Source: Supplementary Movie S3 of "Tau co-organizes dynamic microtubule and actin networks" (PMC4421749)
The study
The authors use purified proteins, without cells, to test whether and how tau, a neuronal microtubule-associated protein, affects microtubules and actin filaments when both are present.

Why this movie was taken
It is the with-tau condition of an assay in which tubulin and actin polymerize at the same time in one chamber; separate movies show no tau and fascin (an actin bundler). Bovine brain tubulin (ATTO-488, green in the merge) and rabbit muscle actin (Alexa-568, red) are mixed with unlabelled recombinant human four-repeat tau. For this condition the methods give 5 µM tubulin, 0.4 µM actin and 0.7 µM tau, at 32 °C. Dual-colour TIRF microscopy shows only what lies close to the glass; single actin filaments can float out of view. Three panels of the same field: tubulin (left, grey), actin (middle, grey), merge (right). The clock is min:s from the start of acquisition, 00:00 to 29:10, about 10 s per frame. Scale bar 10 µm.

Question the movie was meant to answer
When tubulin and actin polymerize together with tau, how does each network grow, and how are the two arranged relative to each other over time?

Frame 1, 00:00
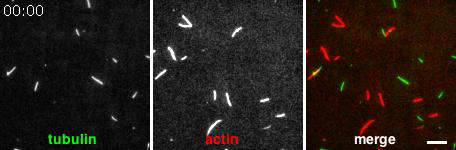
This is a cell-free system of three proteins. Tubulin dimers add to microtubule ends and, with GTP, microtubules normally alternate between growth and rapid shortening. Actin monomers add mainly at filament barbed ends, and single filaments are thin and flexible next to stiff microtubules. Tau, unlabelled here and so seen only through its effects, is known from other work to bind microtubules through its repeat region, promoting their assembly and bundling. Whether it also bundles actin and can hold both polymers together is what the experiment probes. With no motors or nucleotide-driven crosslinkers listed, any co-alignment would have to come from polymer growth, diffusion and tau binding.

At the start both polymers are already present as short, sparse pieces. Microtubules are straight rods of roughly 2 to 6 µm, probably seeds or newly elongated ends. Actin forms rods of about 2 to 8 µm, some slightly bent and two meeting in a V. Single actin filaments this short also look nearly straight, and brightness is scaled for display, so one frame cannot separate single filaments from small bundles.

The networks are largely independent. Most rods lie apart at unrelated angles; one microtubule overlaps an actin rod along its length at the field's edge, and another meets one near its end. Such contacts could be chance, so growth will be the test.

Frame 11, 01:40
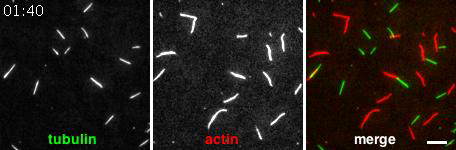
Both polymers are elongating, and a few contacts between them now last longer than a chance crossing would suggest. Microtubules that keep their position gain about 1.5 to 2.5 µm, roughly 1 to 1.5 µm/min, with no clear shortening, and new short ones appear, by nucleation or by landing. Tau probably favours this growth, though only the no-tau movie can show that.

Actin rods become longer and more numerous but are loosely held, pivoting and changing place every 10 s. The V keeps its vertex while its arms swing from nearly closed to a right angle and lengthen, so it behaves as a flexible hinge.

The actin overlapping the left-hand microtubule stays put, and another microtubule keeps touching actin as both reorient. Two short actin rods near the central microtubule's end give way to one longer rod, probably by joining, which remains end to end with it. Tau tethering would explain this; crowding or sticking to glass could too. Most rods are still independent.

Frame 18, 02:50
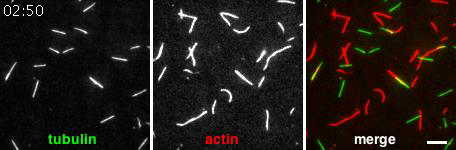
Actin is now being captured along microtubules, so side-by-side contact is becoming a stable arrangement. On the central microtubule, which had actin only at its end, actin lies along the shaft from 01:50, already continuous with the neighbouring rod and thinner than it, so a second filament probably landed within 10 s, overlapping the rod. The actin on the microtubule then stays straight and aligned while its free end bends and swings back, as expected of something held at many points, probably by tau. Actin also stays on the left-hand microtubule and lies along two others, with mobile free tails. Most microtubules give no actin signal, so fluorescence bleed-through is not the cause.

Microtubules still lengthen, by about 1 to 2 µm where measurable, with no clear shortening, and some pivot. Unattached actin keeps changing place, yet the V persists and an X forms, so actin–actin contacts also occur. Some pieces bend into tight arcs, so many are probably single filaments and only the thicker ones bundles.

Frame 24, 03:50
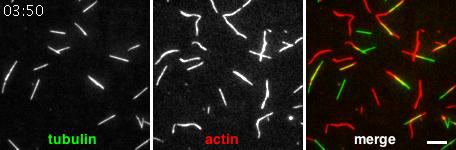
Microtubules are becoming tracks that collect actin, and microtubule contact now outlasts most actin–actin contacts. The left X comes apart by 03:00. By 03:10 a short actin rod that had hovered just beside the neighbouring bare microtubule lies along it, and actin stays there through 03:50 while the X's pieces drift off. On the lower-right microtubule, nearby actin bends sharply to follow the shaft, leaving a free tail. This looks like zippering, in which many weak bonds, probably through tau, outweigh the cost of bending.

A second V, formed between the two upper microtubules while the first stays free, becomes a bridge: by 03:50 its arms continue along both microtubules, one of which has swung into line with its arm. Actin may therefore be steering a loosely held microtubule, though free pivoting could also explain it.

Several microtubules gain about 2 µm, again without clear shortening. The left-hand one lengthens by several µm at about 03:30, too fast for its previous growth rate, so another microtubule probably joined end to end or overlapped. Two microtubules remain almost bare of actin, so capture is still incomplete.

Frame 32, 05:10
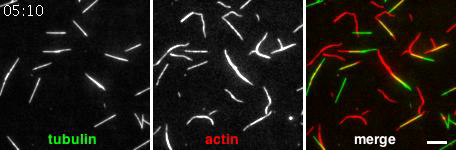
Actin is now forming thicker bundles that run out from microtubules. On the central microtubule, the captured actin roughly doubles in length between 04:00 and 04:20, too fast for monomer addition at 0.4 µM, so another filament has probably been captured or annealed. A side branch swings parallel by 04:40 and merges by 05:00, leaving one bright bundle that continues well past the microtubule's end. This zippering extends over actin with no microtubule beneath it, so actin–actin crosslinking, probably by tau, is also at work.

On the lower-right microtubule, the bent tail disappears within 10 s and actin then lies straight along the shaft. Two microtubules meeting at an angle rotate into one line by 05:00, with actin alongside one of them; either polymer could be guiding the other.

The bridge made by the second V proves reversible: one arm bends away from its microtubule while the other holds. Measurable microtubules gain about 2 to 3 µm without visible shortening, and one at left remains bare.

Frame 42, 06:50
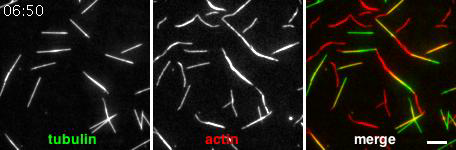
Actin bundles now link separate microtubules into a network. By 05:40 actin extending from the lower-right microtubule meets the end of the central bundle, and this bridge persists. By 06:20 a second bridge joins the upper microtubule to the right-hand one. It starts kinked, then straightens within 10 s, as expected if actin that had been swinging freely zippers into line, probably crosslinked by tau.

The long-bare lower-left microtubule finally captures actin: a rod arrives beside it at a small angle at 05:30, aligns with a bent end by 05:40, and lies straight along it from 06:00. Being bare earlier therefore reflected waiting for an encounter, not inability to bind. One upper microtubule still lacks actin.

Between 05:40 and 06:00 a star of microtubules appears on the lower-right one, far too fast for growth, so preformed microtubules probably landed there, perhaps as a cluster; some arms soon carry actin. Other microtubules gain about 2 to 3 µm, without visible shortening.

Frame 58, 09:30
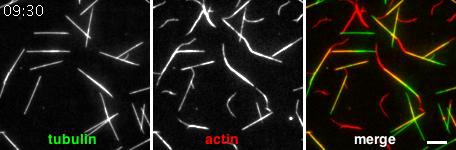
Captured actin is now tying neighbouring microtubules together. The curved actin beside the left-hand microtubules comes down onto them by 08:10, and from 08:40 one bright bundle runs up the long microtubule and forks, one branch lying straight along the horizontal microtubule and the other staying a bent, free tail. A second bridge assembles stepwise: a swinging rod attaches to the end of the lower-left microtubule by 07:20, its free end reaches the tilted microtubule at 09:00, and by 09:30 aligned actin there is brighter. This fits search-and-capture by diffusion followed by zippering, probably through tau. The older bridge to the star persists but is now kinked, perhaps compressed by microtubule growth.

Microtubules gain about 4 to 5 µm, often mainly at one end, without visible shortening. A long one appears across the upper microtubule between 09:00 and 09:30, so it landed preformed, with actin alongside. Actin above also gathers into thick bundles with no microtubule beneath, while the uppermost horizontal microtubule remains largely bare.

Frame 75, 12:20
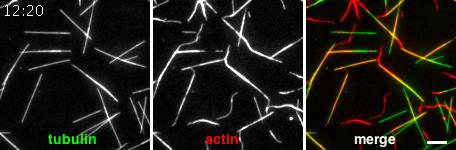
Microtubules now capture actin that was already bundled elsewhere, so the network is joining by reach as well as landing. By 10:00 a faint actin tail extends from the tilted microtubule's end to the side of the central bundle. By 10:30 it is a firm Y-junction that persists while the bundle's free tip keeps swinging, consistent with tau linking actin to actin.

The uppermost microtubule, largely bare until now, catches an arm of the thick actin bundle. By 10:00 the arm's tip bends sharply along the shaft, and by 11:00 the arm has parted, leaving a short piece. The hold on the microtubule therefore outlasted the link to the bundle; either a filament broke or an overlap slid apart. To 12:20 one end of the piece creeps along the shaft at about 0.7 µm/min while the other stays put, as one growing filament end guided by the microtubule would. Another short piece lands on the second horizontal microtubule by 10:50 and holds.

The side branch on the lower-left microtubule zippers in by 10:30. Near the star, a thick, wavy bundle arrives from the right after 11:20 and joins the bridge. Measurable microtubules gain about 3 to 7 µm, still without visible shortening.

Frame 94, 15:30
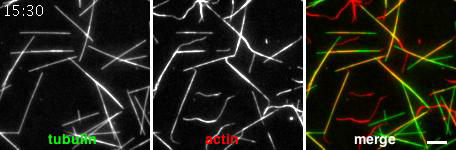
The central bundle's free tip has found a third microtubule, making its Y-junction a hub. By 12:50 the swinging tip reaches the end of the actin on the steep upper microtubule, and the contact persists to 15:30. Microtubules then grow into the gap from the steep and tilted sides, so their ends converge where an actin bridge already lay. Farther right, a microtubule's end grows straight on and away from the actin bridge that bends off its shaft, so actin does not steer this tip.

On the uppermost microtubule, another piece lands at the right end of the actin left behind by 12:30, nearly doubling its length. The two outer ends then advance in opposite directions at about 0.9 µm/min each, always straight along the shaft, so the microtubule guides filament growth both ways, probably on filaments of opposite polarity.

Below, a thick actin bundle and a thin filament join end to end by 12:50 without a microtubule and stay joined, although still flexible. Between 15:00 and 15:30 crossed microtubules appear near the lower star, probably landing preformed. Other microtubules gain about 2 to 7 µm without visible shortening.

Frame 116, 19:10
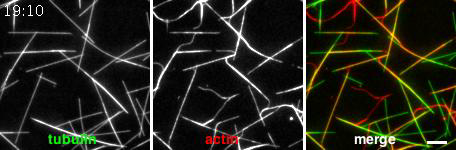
Free actin is now being recruited by microtubules landing beside it. By 16:10 a long, unusually bright microtubule, probably a bundle, comes down below the floating end-to-end actin chain, far too fast for growth. The chain's thick part stays curved at 17:20, then by 18:00 lies straight along the bundle. Its thin arm remains flexible and ends in a Y with another wavy piece, joined by 16:40, so actin–actin links survive capture, as tau crosslinking would predict.

At left, the bent free tail reaches actin on the uppermost microtubule by about 16:40 and holds on as a new bridge.

At the hub, the central and steep microtubules grow straight past the junction, ignoring the actin's turn, and actin on the steep shaft begins to extend straight past that turn too, by about 1 µm at 19:10. Farther right, the microtubule end that had grown away from the actin bridge reaches the actin-covered crossing by about 16:40. Its shaft then bows toward the bridge by 18:00 while the bridge's kink flattens, so the two probably zipper together, each bending the other. Measurable microtubules gain roughly 4 to 8 µm without visible shortening, and several extensions remain bare.

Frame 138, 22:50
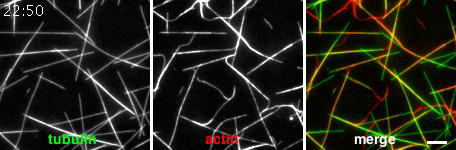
The network is now gaining links through slow growth as well as by capturing swinging tails. Two actin segments on the second horizontal microtubule, about 2 µm apart, close their gap by 22:10; the left one's end advances at about 0.5 µm/min while the facing end stays put, and one straight shaft keeps them aimed at each other. Actin on the uppermost microtubule keeps extending at both ends, about 2 µm/min in total, and meets the short vertical actin to its left by about 20:20. On the steep microtubule, the actin tip that has passed the hub's turn advances straight along the shaft to the central bundle.

The thin arm of the floating chain, previously sweeping past a short bare microtubule, lies along it by 22:10 and stays to 22:50, the zippering expected from many weak tau bonds. Its Y joint survives, though one arm swings. The thick upper bundle's free tail touches the uppermost microtubule's actin at 21:00 but moves on; by 21:40 it spans to the neighbouring diagonal bundle and holds, so not every contact sticks.

Measurable microtubules gain roughly 4 to 8 µm without visible shortening, and established bridges mostly persist.

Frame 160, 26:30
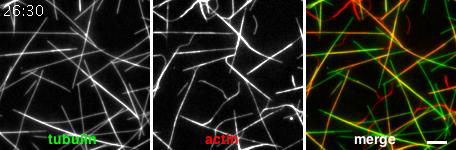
The network is now mostly thickening and closing gaps, largely because filaments elongate along shafts that already carry actin. On the diagonal microtubule at right, a brighter actin layer advances down the shaft over a dimmer one at about 0.9 µm/min, and another piece joins near the lower end at about 23:20, so the lower half nearly matches the upper by 24:00. Actin on the uppermost microtubule adds about 8 µm in total and, by 26:30, reaches the junction with the steep microtubule's actin.

Short free actin pieces tumble and flex between frames in the clearing above, unlike the straight, held actin. A separate short actin rod at right stays in place, lengthens and brightens with no visible microtubule.

The floating chain's thin arm stays along its short microtubule, and as that microtubule's end grows the aligned stretch lengthens by about 2 µm. Only the arm's tip peels away, touching the lower-left microtubule's actin at times from about 23:50 and off it again at 26:30. Long side-by-side contact therefore holds where tip contact does not. The central bundle's link to the wavy bundle also appears to part.

Microtubules gain about 5 to 6 µm without visible shortening; new ends on the central and tilted microtubules outrun their actin and remain bare.

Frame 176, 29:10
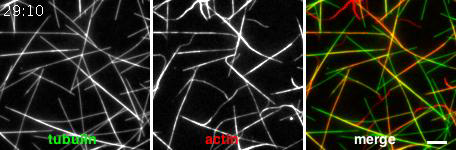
The network ends the movie still growing, with actin extending along a microtubule it already follows. On the steep microtubule, the actin tip that earlier passed the hub's turn has now crossed the central bundle and moves out along the bare lower shaft by about 2 µm, a steady 0.8 µm/min. It stays straight, as growing actin held to the shaft, probably by tau, should, and it is not diverted by the actin it crosses.

The floating chain's thin arm remains zippered to its short microtubule. From about 26:40 its tip meets the actin on the lower-left microtubule again, and this bridge now lasts to 29:10. The Y's other arm straightens and reaches the central bundle only at the end, too late to judge whether it holds. At right, the short actin rod without a microtubule bends at its end onto the actin-covered microtubule below by about 28:00 and stays.

The free filament in the clearing keeps rotating and flexing while lengthening by perhaps 2 µm, so actin without shaft contact grows without fixed direction. Measurable microtubules gain up to about 5 µm without visible shortening. Coalignment coexists with many bare extensions. The companion no-tau movie shows neither lasting alignment nor shaft-bound actin, which favours tau as the link.

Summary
Tubulin and actin polymerize separately but become one linked network, with actin usually adapting to the stiffer microtubules. At 00:00 both are short and mostly apart. By 02:50 actin lies along some microtubules, held straight while its free ends swing. By 03:50 bent actin follows shafts, as zippering by many weak bonds would predict, probably through tau. From about 05:00 actin bundles extend beyond microtubule ends, and by 06:50 they bridge separate microtubules. Swinging tails then catch further partners, making a Y-junction by 10:30 and a hub by 12:50. Preformed microtubules land and recruit floating actin by 18:00. From about 10:00, captured filaments also elongate along shafts at roughly 0.5 to 0.9 µm/min per growing end, closing gaps, thickening the actin, and passing straight through the hub's turn by 19:10. Individual microtubules grow from a few µm to tens of µm, about 1.2 to 1.6 µm/min at their faster end, without visible shortening. Tip contacts and some actin–actin links release or re-form, while long side-by-side contacts persist, suggesting that many reversible bonds together give lasting attachment.

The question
The movie is clear on growth and arrangement. Both networks lengthen together. Actin covers about a tenth of microtubule length at 00:00, about half by 03:50 and 64% by 09:30. About 75% of actin length lies on microtubules by 22:50, where chance would give about 13%. Actin is captured, straightened and bundled along microtubules, then grows along them. Coalignment stays incomplete, with bare microtubules and flexible free actin at 29:10. Guidance is mostly of actin by microtubules: microtubule ends grow straight past actin's turns. One that had diverged from an actin bridge bowed toward it between 16:40 and 18:00, so actin can bend a microtubule without steering its tip.

Companion movies support tau as the link. Without tau, actin stays sparse and unaligned over 42 min, and a microtubule shortens markedly around 08:00. Fascin bundles actin, yet microtubule coverage stays near chance, as it does with one-repeat tau; two- or three-repeat tau gives about 60 to 70%. Actin bundling, crowding or sticking to glass alone therefore do not explain the alignment. Matching of concentrations between movies was not checked.

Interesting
1. Actin ends advance steadily along shafts in both directions on one microtubule, each at about 0.9 µm/min on the uppermost one, while some other ends stay put. This looks like one growing end per filament, with filaments of either polarity accepted. Barbed-end constants from other work (11.6 per µM per s, losing 1.4 per s; PMC4375888) would give about 0.5 µm/min at 0.4 µM; the higher temperature here, or tau, might explain the rest. Sure of the rates, less of the polarity. Test with polarity-marked filaments and tau titration.

2. New microtubule extensions often stay bare while older shafts carry actin, and coverage slips from 64% to 54% as microtubules grow faster than actin. Capture may simply lag, tau might be limiting as polymer accumulates, or new lattice might bind it differently. Sure of the pattern, not the cause. Test with labelled tau, tau titration and late addition of actin.

3. Contact length seems to set lifetime: the floating chain's arm stays zippered to its microtubule from 22:10 to 29:10, while its tip touches and leaves other actin before holding from 26:40. Fairly sure, though movement out of the TIRF layer could mimic some releases. Test by measuring contact lifetimes against overlap length, tau concentration and salt, or by pulling filaments with optical tweezers.

